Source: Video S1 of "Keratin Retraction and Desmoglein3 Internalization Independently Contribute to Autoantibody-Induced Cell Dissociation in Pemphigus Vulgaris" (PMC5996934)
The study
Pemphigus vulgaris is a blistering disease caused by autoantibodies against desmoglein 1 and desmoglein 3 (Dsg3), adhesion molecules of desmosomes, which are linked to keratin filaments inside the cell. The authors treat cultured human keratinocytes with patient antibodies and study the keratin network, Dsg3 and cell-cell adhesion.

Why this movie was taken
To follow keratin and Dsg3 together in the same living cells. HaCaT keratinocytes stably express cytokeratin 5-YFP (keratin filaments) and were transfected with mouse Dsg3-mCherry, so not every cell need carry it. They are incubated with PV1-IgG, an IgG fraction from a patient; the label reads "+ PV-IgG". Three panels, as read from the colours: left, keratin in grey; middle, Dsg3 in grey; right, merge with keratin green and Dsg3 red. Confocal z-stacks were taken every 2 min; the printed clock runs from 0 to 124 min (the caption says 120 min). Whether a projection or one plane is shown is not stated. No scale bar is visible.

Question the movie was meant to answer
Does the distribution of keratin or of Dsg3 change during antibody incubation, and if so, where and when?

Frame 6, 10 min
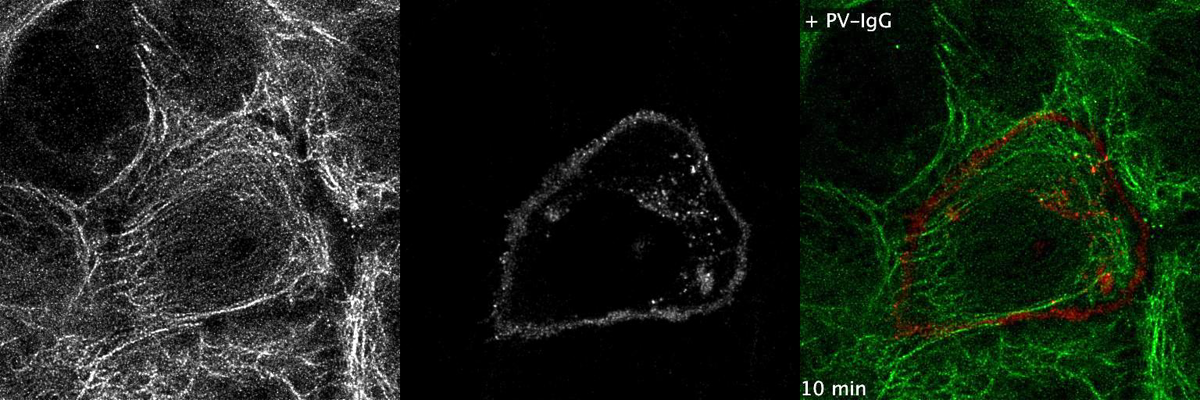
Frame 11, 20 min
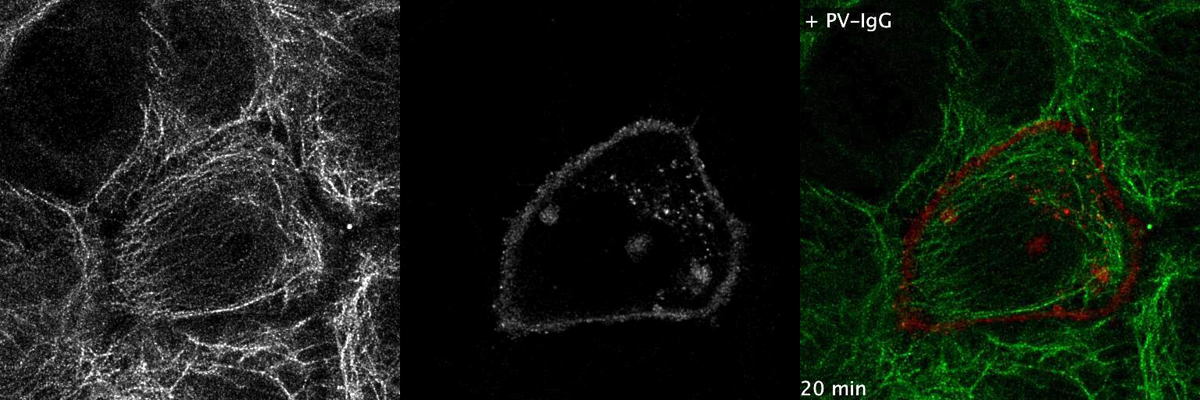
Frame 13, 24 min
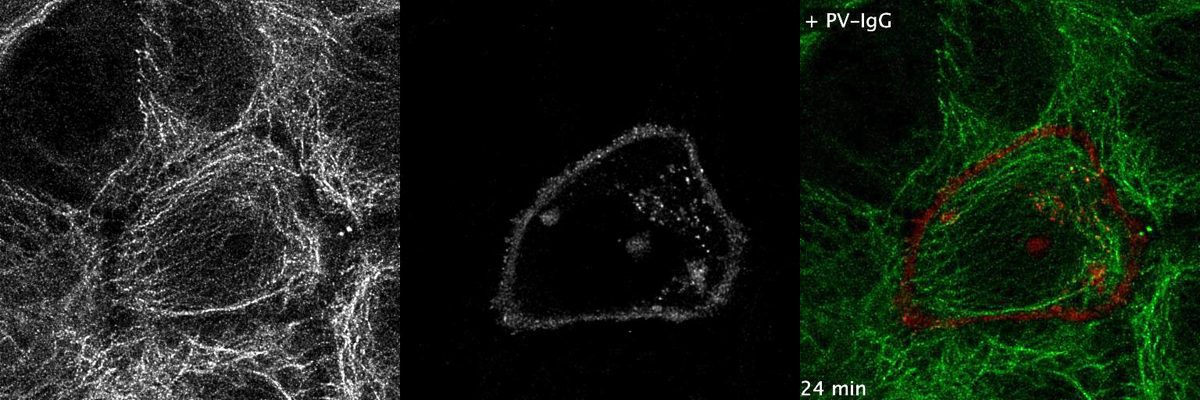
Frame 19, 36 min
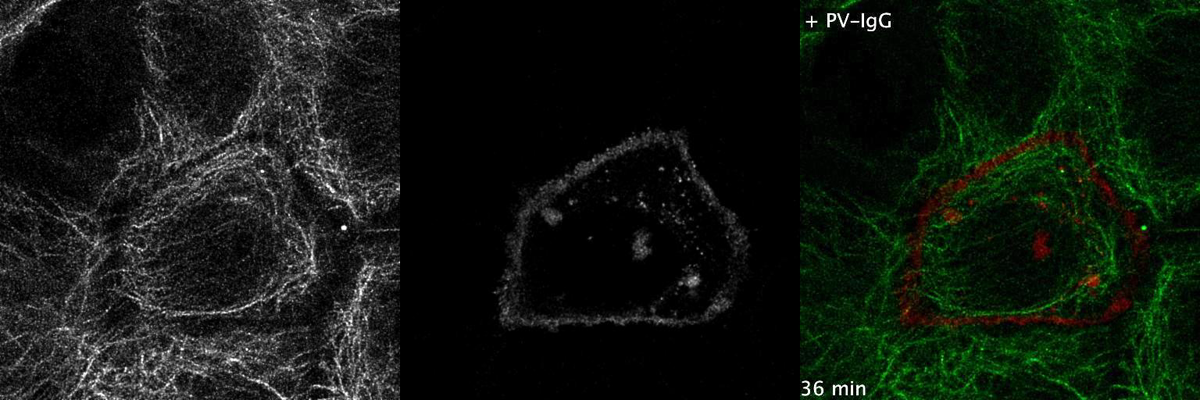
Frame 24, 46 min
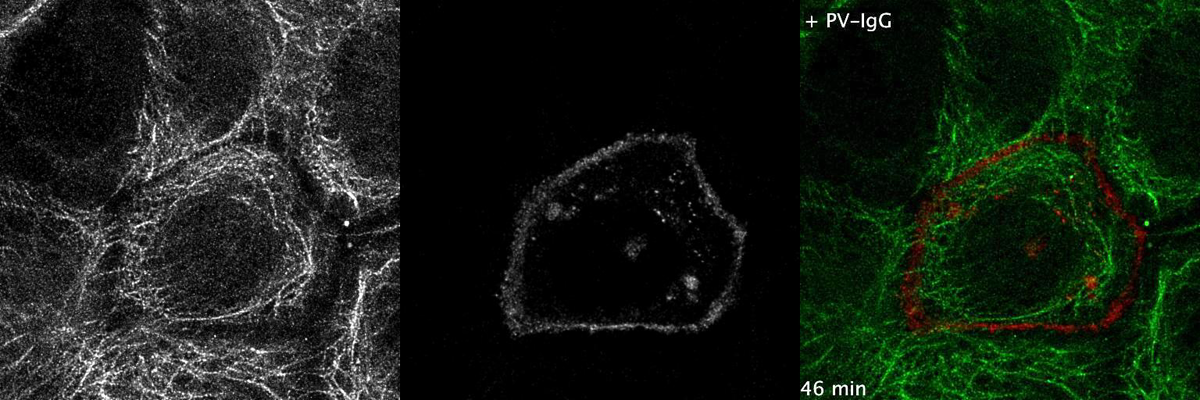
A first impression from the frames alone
A keratin dot and a Dsg3 punctum stay together for about 25 minutes, a candidate internalised desmosome fragment. Seen: a compact keratin dot coincides with a Dsg3 punctum near the upper right border. The notes recorded it only at 20-24 min, but what looks like the same double-positive dot is visible at 30, 34, 42 and 46 min at nearly the same place, while surrounding Dsg3 puncta reshuffle every 2 min. A separate keratin dot deeper in the cell at 102-124 min may also lie near a Dsg3 punctum. Inference: lasting overlap is harder to explain by chance and could be a desmosomal piece taken in with keratin still attached. Autofluorescence, such as a lysosome visible in both channels, would look the same.

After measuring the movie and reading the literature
Keratin dot stays beside a Dsg3 spot
In one skin cell, one compact keratin dot stayed beside a spot of the adhesion protein Dsg3 for most of about an hour, but it was already there 4 minutes into the recording, and neither its identity nor any role of the patient antibody could be tested.

The claim covers one cell. In the single Dsg3-expressing cell of this movie, one compact keratin dot stays beside a Dsg3 punctum; a second did so briefly at the start. The tests that would say what it is cannot be run: there is no empty spectral channel, no raw stack, no control-IgG movie and no organelle or desmosome marker. Video S2 is merge-only, and the merge falsely adds green to bright Dsg3.

What is seen is firm. To avoid choosing spots by hand, I took the brightest keratin spot in one fixed window in every frame. From 4 to 62 min, Dsg3 lies within 4 px in 23 of 30 frames, against 12% after displacement and 15% after shuffling frames; after 62 min it falls to 1 of 31. In the reader's own frames it is 11 of 14. The hand-assigned track agrees, at 23 of 26 against 4.6 expected. Other bright keratin dots in the cell carry Dsg3 in only 15 of 111 cases.

Several results weaken the picture. The two signals are mostly side by side, 2-3 px apart, with Dsg3 often cupping the dot from changing directions. Their steps correlate at 0.89, but displaced positions reach 0.90, so joint movement is not proven. Dsg3 from two frames earlier also matches more often than other shifts (43-48%), unexplained. The late dot at 100-124 min has no lasting partner.

Leakage of keratin light is too weak: saturated keratin elsewhere gives about 2 grey levels in the Dsg3 panel, the dot about 35. Autofluorescence is less likely, because the centres differ and neighbours almost never show such dots in red, but it is not excluded.

Cause and mechanism are untested. The dot exists at 4 min, long before the 90 min at which the paper sees Dsg3 internalisation, and intracellular Dsg3 puncta are present at time 0 and with control IgG. The likeliest inference is keratin on or in a pre-existing Dsg3 compartment, perhaps endolysosomal or autophagic. A desmosome fragment with keratin attached is possible, not shown.

The source does not mark the pairing in the passages and figures inspected (1-3, 5-7, S1). The nearest paper opened finds DSG1 endosomes without desmoplakin in patient skin. What is left as new is one live, roughly hour-long adjacency: a lead of modest interest.

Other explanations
1. Autofluorescent granule, e.g. lysosome (about 15%).
For: compact, bright, persistent, present from the start; no empty channel. Sequential imaging of a moving grain could offset the channels.
Against: a single grain should be concentric with a constant ratio, but the centres differ and the shapes vary. Of 757 compact bright dots outside the eroded cell mask only 6 exceeded 40 in the Dsg3 panel, some of them in one badly masked frame.

2. Chance neighbour in a punctate cytoplasm (about 8%).
For: one dot picked after the fact; one displacement direction reaches 43% (64% in frames 11-24); the 2-frame-earlier shift gives 43-48%.
Against: 23 of 30 versus 12-15%.

3. Keratin light leaking into the Dsg3 channel (about 4%).
For: faint filament-like lines in the Control-IgG Dsg3 zooms of Fig. 3A.
Against: near-saturated keratin outside the cell averages 1.9 in the Dsg3 panel, dot A about 35; bright debris reads 0.1-24.

4. Colour mixing in the merge (about 1%).
For: it does occur.
Against: the pairing is in the grey panels.

5. Fixed misregistration or deconvolution artefact (about 2%).
For: stacks were deconvolved.
Against: the offset direction changes, and neither makes a pairing last about an hour.

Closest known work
Nearest, PMC6861377 (opened in passages): in pemphigus foliaceus skin, DSG1, plakoglobin and IgG enter endosomes without desmoplakin, an argument against uptake of whole or half desmosomes; it cites earlier reports of vesicles that seemed to contain detached desmosomes. Same: desmosomal cadherin in endosomes. Differs: fixed skin, DSG1, keratin not followed.

PMC3907498 (opened in passages): PV-IgG drives raft-dependent Dsg3 uptake from linear arrays. Differs: no keratin particle tracked.

PMC3513318 (opened in passages; abstract): polyclonal PV-IgG causes Dsg3 clustering and endocytosis. Differs: no live keratin.

PMC7010626 (opened in passages): keratin particles form at desmosomes in live embryos and HaCaT cells. Differs: at the membrane, during assembly, no cytoplasmic Dsg3 vesicle.

PMC5996934 (source, opened): same cells and labels; no such dot.

PMC7840912 (abstract only): motility of mutant keratin granules; no Dsg3.

Left as new: only the live, roughly hour-long adjacency of one keratin dot and a Dsg3 punctum, n = 1 cell.

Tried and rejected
- Co-motion as proof of coupling: rejected. Correlation 0.89 is within the displaced range (median 0.77, maximum 0.90). The earlier per-axis values of 0.96 and 0.84 are inflated by matching on proximity.
- Late dot at 100-124 min: no lasting Dsg3 partner; fixed window in frames 33-63 gives 1 of 31.
- Merge-panel yellow: rejected, codec colour mixing.
- Video S2: discarded; its 90% or higher coincidence rates include printed text and merge mixing.
- General keratin enrichment at Dsg3 puncta: only 0.27 SD over 2,654 detections, and merely about 5% in the bright ones; not a general phenomenon.
- Time shift of -2 frames remains raised (43-48%), unexplained even with drift correction.

